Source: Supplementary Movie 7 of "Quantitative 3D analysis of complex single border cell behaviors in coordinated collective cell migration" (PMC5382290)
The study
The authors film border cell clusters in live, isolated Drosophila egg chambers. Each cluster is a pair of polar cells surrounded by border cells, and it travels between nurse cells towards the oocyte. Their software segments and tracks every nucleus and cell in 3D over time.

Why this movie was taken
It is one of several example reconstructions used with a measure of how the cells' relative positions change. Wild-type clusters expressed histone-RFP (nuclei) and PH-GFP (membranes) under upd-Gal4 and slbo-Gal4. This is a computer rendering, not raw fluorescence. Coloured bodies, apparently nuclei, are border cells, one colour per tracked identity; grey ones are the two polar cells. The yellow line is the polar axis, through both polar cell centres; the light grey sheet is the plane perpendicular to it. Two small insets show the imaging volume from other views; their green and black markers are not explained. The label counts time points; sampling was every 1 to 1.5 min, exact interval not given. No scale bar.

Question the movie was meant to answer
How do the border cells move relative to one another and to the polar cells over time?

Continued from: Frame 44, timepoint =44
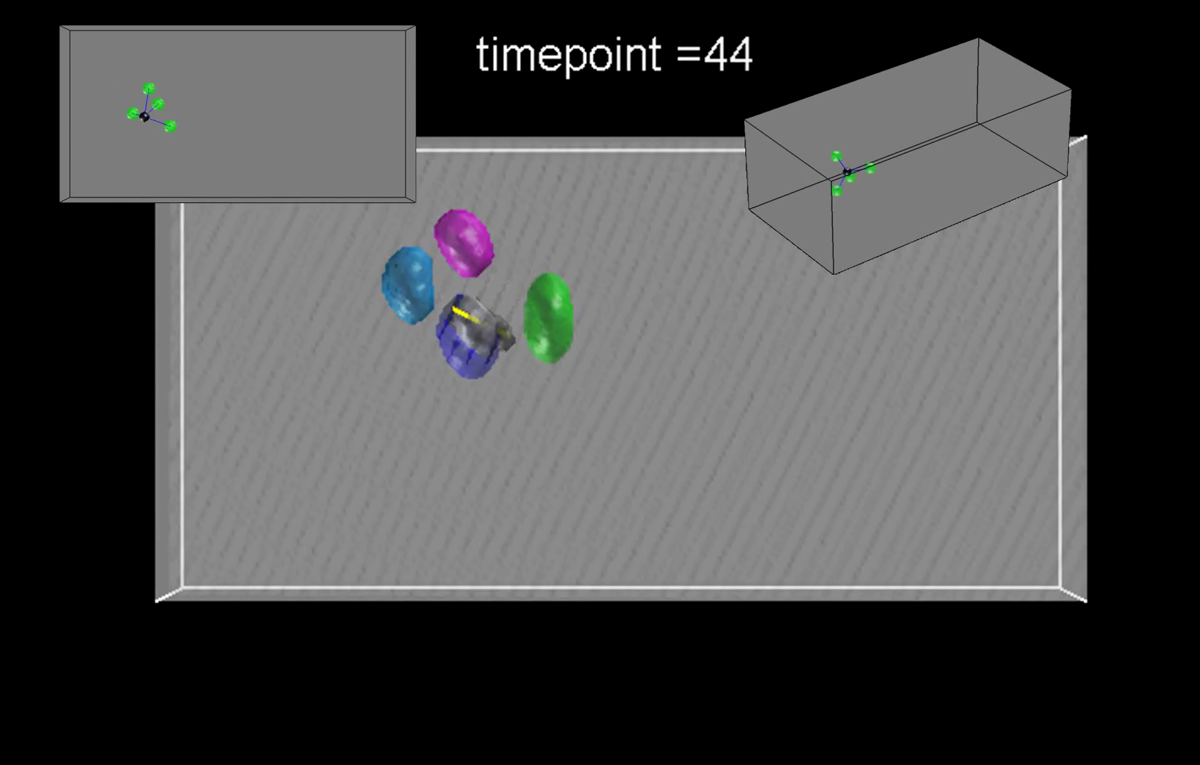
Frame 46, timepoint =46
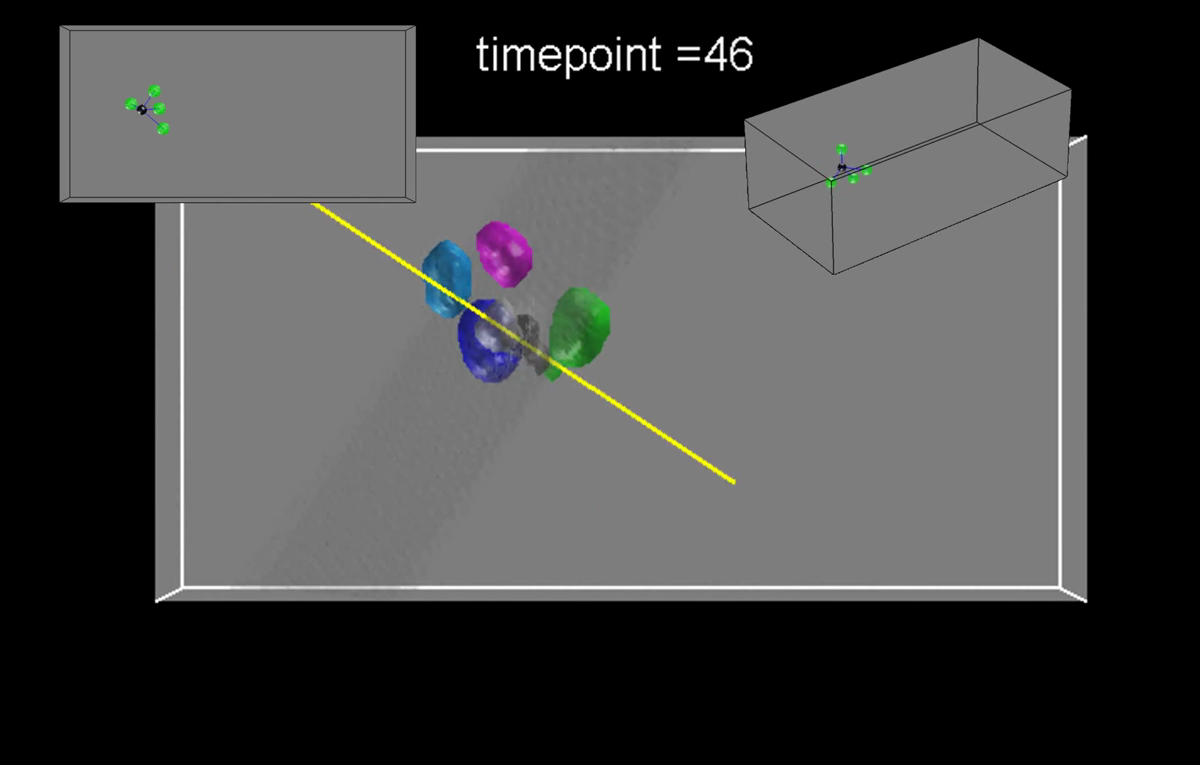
The cluster goes on advancing, and the polar pair swings back out of its steep tilt. All four border cell nuclei shift toward the open space in both steps. The two rear cells gain about half a nuclear length, but the foremost and the polar pair gain roughly a third, so the rear closes up. Rear border cells may be pushing or retracting, though neither is drawn. Coming straight after the advance at timepoint 44, this makes the migration sustained.

The polar axis keeps nearly the same heading in this view but levels strongly in depth, bringing its plane nearer edge-on. Whether the ring rolls with the polar pair cannot be told from this single view. One polar nucleus is still small and irregular, so part of the levelling may be segmentation.

The two rear nuclei move only about 5–10° round the polar pair and the foremost scarcely changes angle; their order is kept. The cluster can therefore translate without turning much in this view and without neighbour exchange.

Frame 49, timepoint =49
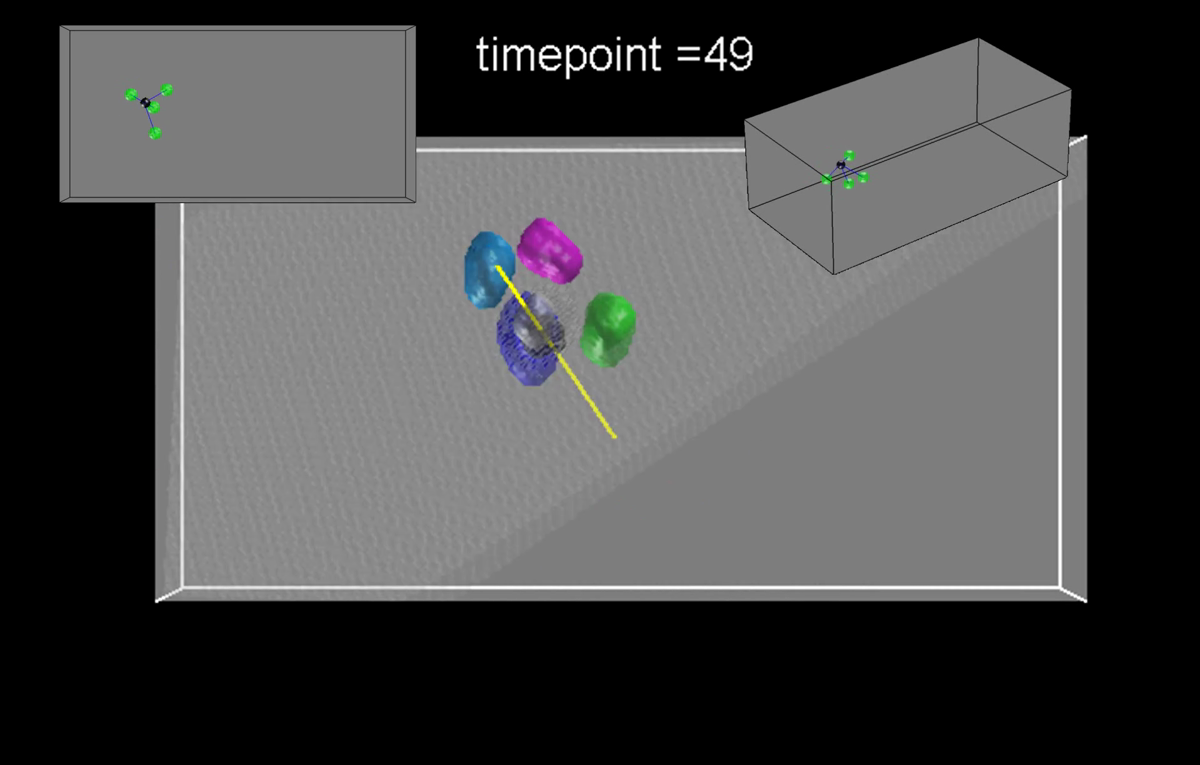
The cluster keeps advancing, with its rear again gaining on its front, while the polar pair tips over at the end. The three rearward border cell nuclei move steadily toward the open space by about half a nuclear length. The foremost and the polar pair gain roughly a third, and the foremost stalls in the last step, so the group tightens. The rear border cells may be retracting or pushing, though no membranes are drawn. The gain adds to those at timepoints 44 and 46 without reversal, so the cluster is now travelling and not just fluctuating in place.

The polar axis wavers by about 10°, then swings about 27° in one step and tips steeply in depth, while the visible border cells turn only about 10° in this view. Their order is kept; the foremost stops capping the axis because the axis left it. The polar pair therefore seems to move within a steadier ring, although the ring's own roll in depth is not shown. One polar nucleus remains small and partly hidden, so segmentation may exaggerate the tip.

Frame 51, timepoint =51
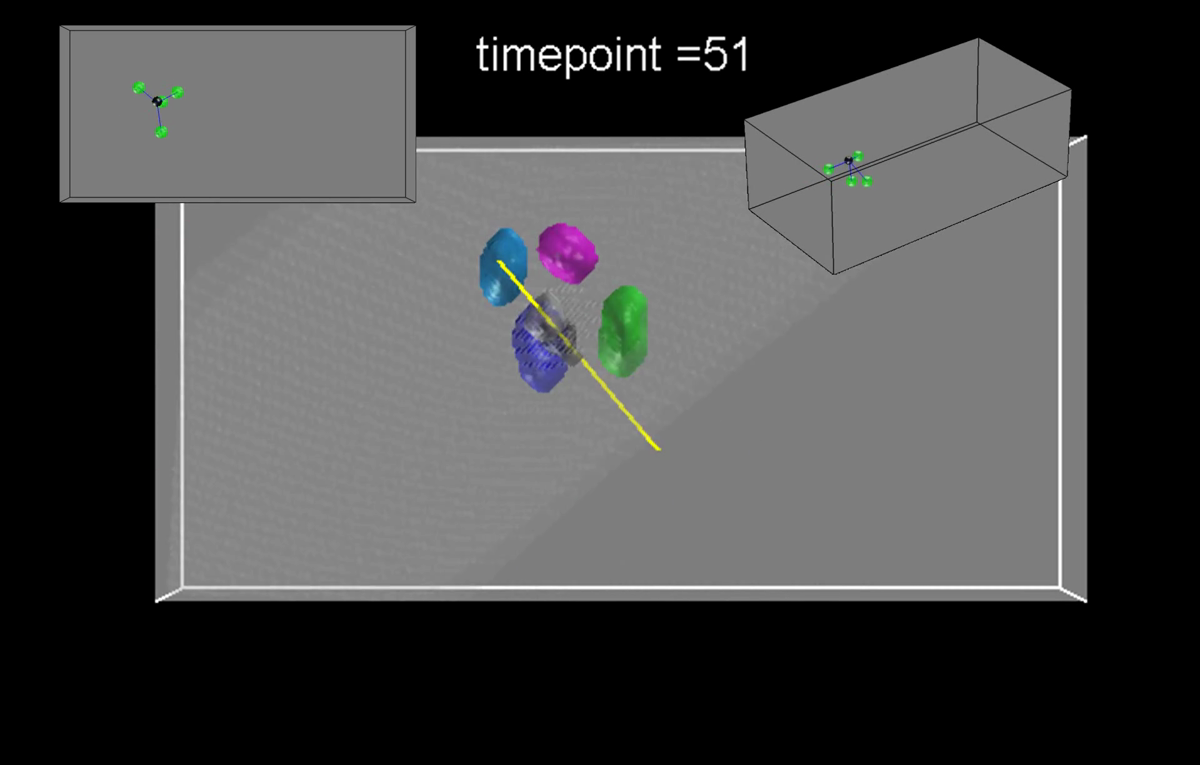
The cluster advances again, now with front and rear keeping pace. After little movement in the first step, the polar pair and all four border cell nuclei shift together toward the open space, by roughly a fifth of a nuclear length. This continues the advance seen since timepoint 39, so net migration is now well supported. The foremost cell has resumed moving and the rear no longer closes up, so retraction or pushing from behind need not dominate; front and rear traction on the nurse cells may be better matched, though neither is drawn.

The border cells hardly turn in this view. The polar axis swings back about 11°, recovers about 5°, and partly levels in depth. Order is kept, so the advance again needs no neighbour exchange. Polar nuclear outlines remain irregular, so the axis change is less secure than the shared advance.

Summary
Border cells migrate as a group: they grip nurse cells while carrying two non-motile polar cells, whose Upd recruits them (PMC8129793). In other work, E-cadherin supplies both internal cohesion and external grip; here only nuclei and the polar axis are drawn.

Until about timepoint 32 the cluster mostly turned, and the polar pair crept forward by about three-quarters of a nuclear length. Shared turning ran through this phase, partly in the plane of the view (4–6, 14, 24–32) and partly as a roll in depth (6–13), with unequal sliding of single cells on top. The polar pair repeatedly ran ahead, stalled or reversed (20–24), then the ring slid past it (33–39). From about 39 to 51 the cluster advanced by roughly one and a half nuclear lengths while the ring turned little in this view.

The two insets restart from timepoint 1 at timepoint 33 and replay to the end, so they bear only on timepoints 1–32. The late advance rests on the main view, where the polar pair and all four border cells share it. The ring's depth motion after 32 is not shown.

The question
The movie answers well for the first 32 timepoints. Combining the two insets in depth, the border cells mainly circulate together around the polar pair, about an axis tilted some 40° from the line of sight; the step-by-step turns add up to about 245° by timepoint 32. In a typical step each border cell moves about 12° round the polar pair, of which about 7° is not explained by shared rotation, so individual sliding is real. Yet the slides largely cancel: one rotation carries the arrangement at 1 onto that at 32 to within about 15° per cell. The order swap seen in the main view around 8–11 is one cell passing a nuclear length behind another during the oblique roll, plus some sliding toward the far-flank cell; the starting circular order is back by 23 and persists at 51. No inset marker is singled out here, as one is in the companion movie of neighbour exchange. Lasting neighbour exchange is therefore not supported, though four cells give a weak test.

The polar axis turns roughly 260° in this view, with reversals, so ring and polar pair are only loosely coupled. Uncertain polar segmentation prevents exact measurement of that coupling.

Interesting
Border cells circulate persistently in one sense through about 32. This could reflect self-reinforcing unequal traction or intrinsic handedness. I am confident of the turning, but one cluster cannot show handedness. Rotation sense could be scored across many clusters, with and without Myosin 1D.

Turning fades as forward movement increases (32 versus 51). Traction may realign from torque to thrust, perhaps through guidance cues or the space between nurse cells. In other work, border cell clusters that lose front-biased protrusions tumble and progress more slowly (PMC8129793). My confidence is moderate, because depth rotation is not shown late. Raw volumes could be tracked alongside a Rac activity reporter, then Rac photoactivated in one cell or PVR/EGFR guidance blocked.

The polar pair moves in bursts while the ring moves more smoothly (24–29, 33–39). Adhesions between them may alternately hold and slip. My confidence is low, because irregular polar nuclear outlines could mimic jerks. Polar-cell membranes and E-cadherin could be imaged at shorter intervals, and E-cadherin reduced only in polar cells to see whether coupling falls.

